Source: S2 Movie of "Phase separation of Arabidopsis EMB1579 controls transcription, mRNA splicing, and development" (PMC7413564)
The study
The authors examine what the nuclear protein EMB1579 does in Arabidopsis thaliana, using mutants, live imaging of the tagged protein and work with purified protein.

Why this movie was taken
It is part of the basic description of EMB1579 bodies in living root cells. It shows one nucleus of an emb1579 mutant seedling carrying EMB1579 fused to tandem copies of GFP (green), expressed from its own promoter. In this FRAP (fluorescence recovery after photobleaching) experiment, a single body, marked by the white box and arrow, is bleached with 488 nm and 405 nm laser light for 5 s. Single panel, laser scanning confocal, one image every 4 s; the printed clock runs from -4 s to 36 s, negative time being before bleaching. Scale bar 5 µm.

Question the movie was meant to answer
What happens over time to the fluorescence of a single EMB1579 body after it is bleached, and on what timescale?

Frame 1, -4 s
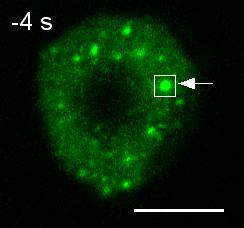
In this root-cell nucleus, EMB1579 is split between two pools: a dilute one spread through the nucleoplasm and a concentrated one gathered in compact bodies. The GFP fusion, driven by its own promoter in the emb1579 mutant, reports both as a diffuse haze dotted with a dozen or more bright foci of differing size and intensity. The protein is largely missing from a rounded central region about 3 µm across, most probably the nucleolus, so these bodies belong to the nucleoplasm around it.

Nuclear bodies such as speckles have no membrane in other systems. Weak, multivalent contacts among proteins, and often RNA, hold them together while individual molecules come and go. The same steady appearance could also come from a solid aggregate or from protein tightly bound to a fixed scaffold, and a still image cannot separate these.

Bleaching will destroy the GFP signal in one body without removing the protein, so returning signal should come mainly from unbleached EMB1579 moving in. GFP can also recover by itself from a temporary dark state (PMC4169462), which mimics movement. Before the bleach, the chosen body is round, roughly 0.6 µm wide and the largest bright body in the nucleus. Its centre is saturated in the image, so its true starting brightness is unknown and its width is probably overstated. Its roundness would suit a liquid-like droplet, but at this size, near the resolution limit, shape is weak evidence. The surrounding haze offers a ready supply for exchange.

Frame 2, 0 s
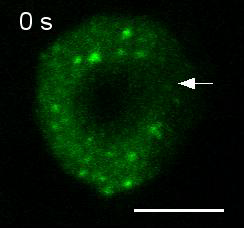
The laser has destroyed the GFP fluorescence in the chosen body, which is now indistinguishable from the dim nucleoplasm around it. The EMB1579 body itself is probably still there, holding darkened protein.

The bleach reached further than the single body my earlier note expected. The nucleoplasmic haze has dimmed across that whole side of the nucleus, and two small neighbouring foci have faded or vanished. Stray laser light probably contributed, as did mobile EMB1579 passing through the beam during the 5 s exposure; a slight focus shift could also hide small foci. Bodies on the far side remain bright, and the haze there is clearly stronger, so the diffuse pool has not yet evened out across the nucleus.

This weakens the idea of a ready local supply: much of the nearby EMB1579 is now dark too, so refilling the body with fluorescent protein may depend partly on transport from farther away. Exchange cannot be judged yet, because this frame sets only the starting point.

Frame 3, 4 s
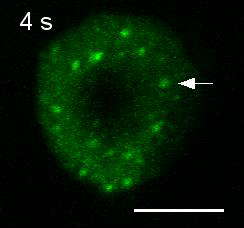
Fluorescent EMB1579 is already entering the bleached body: within 4 s a distinct, round focus has returned at the arrow, still only about half as bright as the brightest bodies. Because the focus returns at the old site, the body itself probably outlived the bleach, and unbleached molecules are most likely arriving through the nucleoplasm and being held there. The darkened molecules cannot be seen, so whether they have left yet is unknown. The focus stands out above the haze around it, so the body is concentrating the protein again rather than just sharing in a general brightening.

The haze around and above the body has risen from about a third to nearly half of its pre-bleach level while the far-side haze has fallen slightly. This opposite change suggests that diffuse EMB1579 is spreading across the nucleus. The depleted surroundings were thus less of a barrier to early refilling than my last note implied.

This argues against a body made wholly of immobile protein, but fast exchange with a fixed scaffold would look the same. Reversible GFP darkening, which can mimic recovery within seconds (PMC4169462), or a small focus shift could also contribute.

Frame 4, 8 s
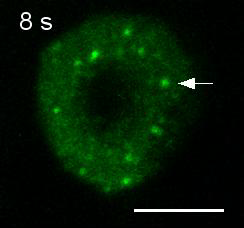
The bleached body keeps gaining fluorescent EMB1579: its focus is clearly brighter than at 4 s and rivals several unbleached bodies. It has regained at most about half to two-thirds of its displayed pre-bleach signal in 8 s, since the saturated starting value hides the true peak. A sizeable share of the body's EMB1579 therefore probably swaps with the nucleoplasm within seconds, and nothing yet shows the rise ending. The body regains its signal at the same spot, as expected if dark and bright molecules trade places within a structure that persists.

The haze is also evening out as diffuse EMB1579 spreads across the nucleus, although part of the bleached side remains dim. Supply across the nucleus may thus help set the pace, along with binding and release inside the body.

Several unbleached bodies have faded, including one beside the nucleolus, while others hold steady. Such patchy loss fits bodies drifting out of focus better than a shared drain of bright protein. It also makes general brightening an unlikely cause of the recovery, but a focus change at this one body remains possible.

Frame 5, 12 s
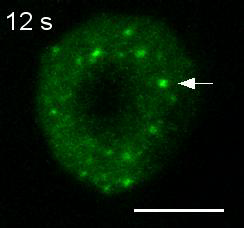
The bleached body has now regained enough fluorescent EMB1579 to rank among the brightest in the nucleus, although the haze just outside it is still weaker than on the far side. The body is therefore probably capturing and holding incoming molecules, rather than simply matching the local diffuse pool.

The gain since 8 s is at least as large as the gain from 4 to 8 s, so refilling has stayed steep for 12 s. It cannot all be credited to exchange: an unbleached body nearby brightened by roughly three-quarters as much, while bodies elsewhere held or dimmed slightly. Bodies also shift by 0.1-0.2 µm in differing directions, as expected if each jiggles within the crowded nucleoplasm and moves in and out of the thin optical section. Whether the rise has now ended cannot be told from this frame.

A faint focus has emerged beside the bleached body, on the dimmed side. It may be a neighbour lost at bleaching that is also refilling, or a body drifting into focus.

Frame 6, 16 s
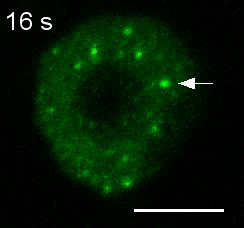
The bleached body has stopped gaining EMB1579 noticeably: it is about as bright as at 12 s and among the brightest in the nucleus. This supports a plateau after a steep rise over the first 12 s. At a plateau, exchange probably continues, but molecules entering and leaving carry similar fluorescence, so the swap no longer shows. The share of permanently trapped protein cannot be judged from this level: the starting signal was saturated, and the bleach also removed bright protein from the pool that refills the body.

The bodies keep jiggling independently: one beside the nucleolus moved about 0.3 µm, while its bright neighbour moved about half that in another direction. The nucleolar void has also changed outline and faint foci have appeared near its edge, so the optical section has probably shifted slightly.

The faint focus beside the bleached body has dimmed again, so my suggestion that it was a refilling neighbour is now weaker. The far edge of the bleached side remains dim, perhaps partly because the nucleus is thinner there.

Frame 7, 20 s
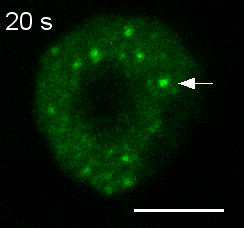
The bleached body is holding its recovered EMB1579: it is about as bright as at 12 and 16 s and is now the brightest in the nucleus, so the plateau has lasted about 8 s. Arrival and departure of fluorescent molecules are probably close to balanced. Its size and outline have not changed measurably over these frames.

Unbleached bodies vary more than the bleached one. A body beside the nucleolus, on its lower bleached side, has faded to a smudge, and another across the nucleolus looks broader and softer. Movement through the thin optical section explains this more simply than assembly or dissolution within 4 s.

The haze above the bleached body now nearly matches the rest, so diffuse EMB1579 has largely evened out there. The nucleoplasm below the body has instead grown dimmer since 16 s, in the same area where the nearby body faded. Slow diffusion could delay refilling but would not cause a fresh loss beside brighter nucleoplasm, so that edge of the nucleus is probably moving out of the optical section.

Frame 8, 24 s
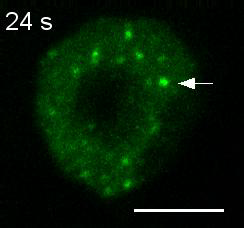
The bleached body still holds its recovered EMB1579 and is now the brightest in the nucleus by a clear margin, so the plateau has lasted about 12 s. The plateau itself cannot reveal how fast molecules are swapping; that evidence comes from the steep first 12 s. Several unbleached bodies are slightly dimmer, so part of the bleached body's high rank may reflect its good focus.

Many bodies on the far side and at the lower end of the nucleus moved 0.1-0.3 µm in roughly the same direction, while the bleached body barely moved. I earlier described the motion as independent jiggling, but here part of it is shared, probably from a small drift, turn or deformation of the nucleus. The bright body above the nucleolus now looks stretched, with a dimmer lower end; two overlapping bodies or motion during the scan could explain this, so it is not evidence of fusion or splitting.

A small focus has become clear again where a neighbour above the bleached body was lost at bleaching. It stands above its haze by nearly as large a ratio as before, so it has probably taken up bright EMB1579 too, although a focus change could bring it out as well. A second faint focus, on the nucleolar side of the body, was already visible at 20 s. The earlier faint focus on the outer side has now disappeared, and the nucleoplasm below remains dim.

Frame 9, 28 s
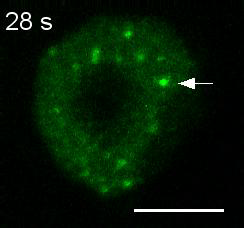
The bleached body keeps its recovered EMB1579 and is still the brightest focus in the nucleus, extending the plateau to about 16 s. A body refilled only by a passing focus change would probably have flickered as its neighbours do. This steadiness therefore favours real exchange, with fluorescent arrivals and departures now near balance.

The small focus above the body, where a neighbour was lost at bleaching, persists for a second frame, which slightly favours a refilled body over a passing flicker. The separate faint focus on the nucleolar side has vanished from its place, while a weak shoulder appears on that side of the bleached body. The focus may have moved close to the body or simply left the optical section; one step cannot separate these.

The stretched body above the nucleolus is now more evenly bright along roughly 0.8 µm. Because the shape has lasted two frames, scan motion alone is less likely, but two close or overlapping bodies still fit as well as one deforming droplet.

Several bodies moved about 0.1-0.25 µm in differing directions while others stayed put, so local jiggling again outweighs the shared drift at 24 s. The nucleoplasm below the bleached body remains dim.

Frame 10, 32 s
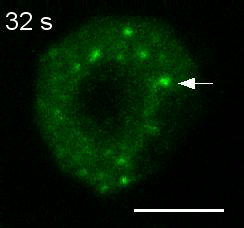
The bleached body still holds its recovered EMB1579 and remains the brightest in the nucleus, so the plateau has now lasted about 20 s, against roughly 12 s for the steep return. Any exchange now is probably near balance and therefore invisible. The level looks lasting, although faster exchange cannot be told from slower exchange at this stage.

The elongated body above the nucleolus has become a more compact, tilted oval. A droplet relaxing toward roundness would do this, but so would two close bodies shifting or one turning in the optical section, so it is not good evidence of liquid behaviour.

Several bodies shifted 0.1-0.25 µm in broadly the same direction, suggesting a small movement of the nucleus on top of local jiggling; the bleached one moved less than 0.1 µm. A body on the far side has nearly merged into the haze, probably by leaving focus. The outer nucleoplasm below the bleached body has not refilled and is now dimmer than just after the bleach, which fits that edge leaving the optical section better than slow supply alone.

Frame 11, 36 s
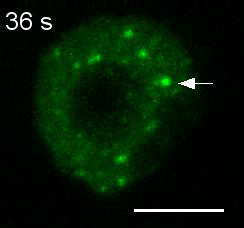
The bleached body ends the movie still loaded with fluorescent EMB1579 and the brightest focus in the nucleus, so the plateau has lasted about 24 s after a steep return within roughly 12 s. Much of the body's EMB1579 therefore probably exchanges with the nucleoplasm within seconds, while the structure holding it persists. A plant spliceosomal protein, U1-70K, likewise recovers in speckles within 20 s (PMC2278372). This argues against a mostly solid aggregate, but a liquid-like condensate and rapid binding to a fixed scaffold would both recover this way (PMC9758202). A mobile fraction would need an unsaturated starting image and intensities corrected for the bleached pool and focus.

The body's main focus is compact, with a weak shoulder on the nucleolar side. That may be a smaller body lying close by, so it is not proof of fusion.

The body above the nucleolus has stretched again to about 0.75 µm, now lying more along the nucleolar edge. That reversal weakens the droplet-relaxation reading I offered at 32 s and better fits two close bodies, or one turning in the optical section. Other bodies sharpen or fade as they shift slightly. The outer nucleoplasm below the bleached body never visibly refills; it has kept losing signal as the visible nuclear edge there draws inward, so a shift of the nucleus or its shape in the section is the likelier cause.

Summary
EMB1579 is shared between a dilute nucleoplasmic pool and compact bodies, and is largely missing from a central region that is probably the nucleolus. At -4 s the chosen body is round, about 0.6 µm wide and so bright that its centre is saturated. By 0 s the laser has destroyed its GFP signal and cut the haze near it to about a third, fading to no loss on the far side. A focus returns at the same place by 4 s, and rises steeply through 8 s to 12 s. It then holds roughly steady to 36 s. Unbleached EMB1579 probably arrives through the nucleoplasm and is captured by a structure that persists, while darkened molecules leave unseen. Haze near the body climbs as far-side haze falls, until both sit at roughly 0.65-0.8 of their pre-bleach levels, so the diffuse pool redistributes across the nucleus. Other bodies shift by a few tenths of a micrometre and change in brightness, mostly through movement in the optical section. No clear fusion, splitting or dissolution is visible.

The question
The body loses its fluorescence and regains nearly all it will regain by about 12 s: roughly 40% of the plateau contrast at 4 s, 70% at 8 s and all of it by 12 s. The 16-36 s frames show a plateau. The half-time is about 4-5 s, from one body sampled every 4 s. The nearby haze recovers with a similar or slightly longer half-time, 6-7 s, so supply through the nucleoplasm may help set the pace and the time is not a clean residence time. The completeness of recovery is unknown. The displayed signal returns to about 70-80% of its starting value, while the nuclear pool itself fell to about 70-75%, but saturation before the bleach hides the true start. The smaller apparent size afterwards may also come partly from that saturation. A plant spliceosomal protein, U1-70K, recovers in speckles within 20 s (PMC2278372). Rapid exchange fits a liquid-like condensate, but reversible binding to a fixed scaffold fits too, and FRAP of a whole body cannot separate them (PMC9758202).

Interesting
1. Two small foci near the body lost most of their signal at bleaching. One becomes clear again at its old place at 24-28 s, then weakens; the other is faint up to about 20 s and then disappears. The first may have refilled by exchange, more slowly than the large body, or both may simply move in and out of focus. Confidence is low. Fast z-stacks with bleaching of bodies of different sizes would test this.

2. The outer nucleoplasm below the body does not refill but keeps dimming to 36 s, including parts the bleach barely touched, and the visible nuclear edge there draws inward by several tenths of a micrometre to about 1 µm. A change of nuclear shape or of the optical section explains this better than a diffusion barrier, with moderate confidence. A z-stack with a chromatin marker would decide.

3. Bodies move only a few tenths of a micrometre, and the bleached one ends about 0.2 µm from its start. Chromatin or the nucleolar edge may confine them. I am fairly sure of the limited movement, but not of its cause. Three-dimensional tracking alongside labelled chromatin, corrected for nuclear drift, would test it.

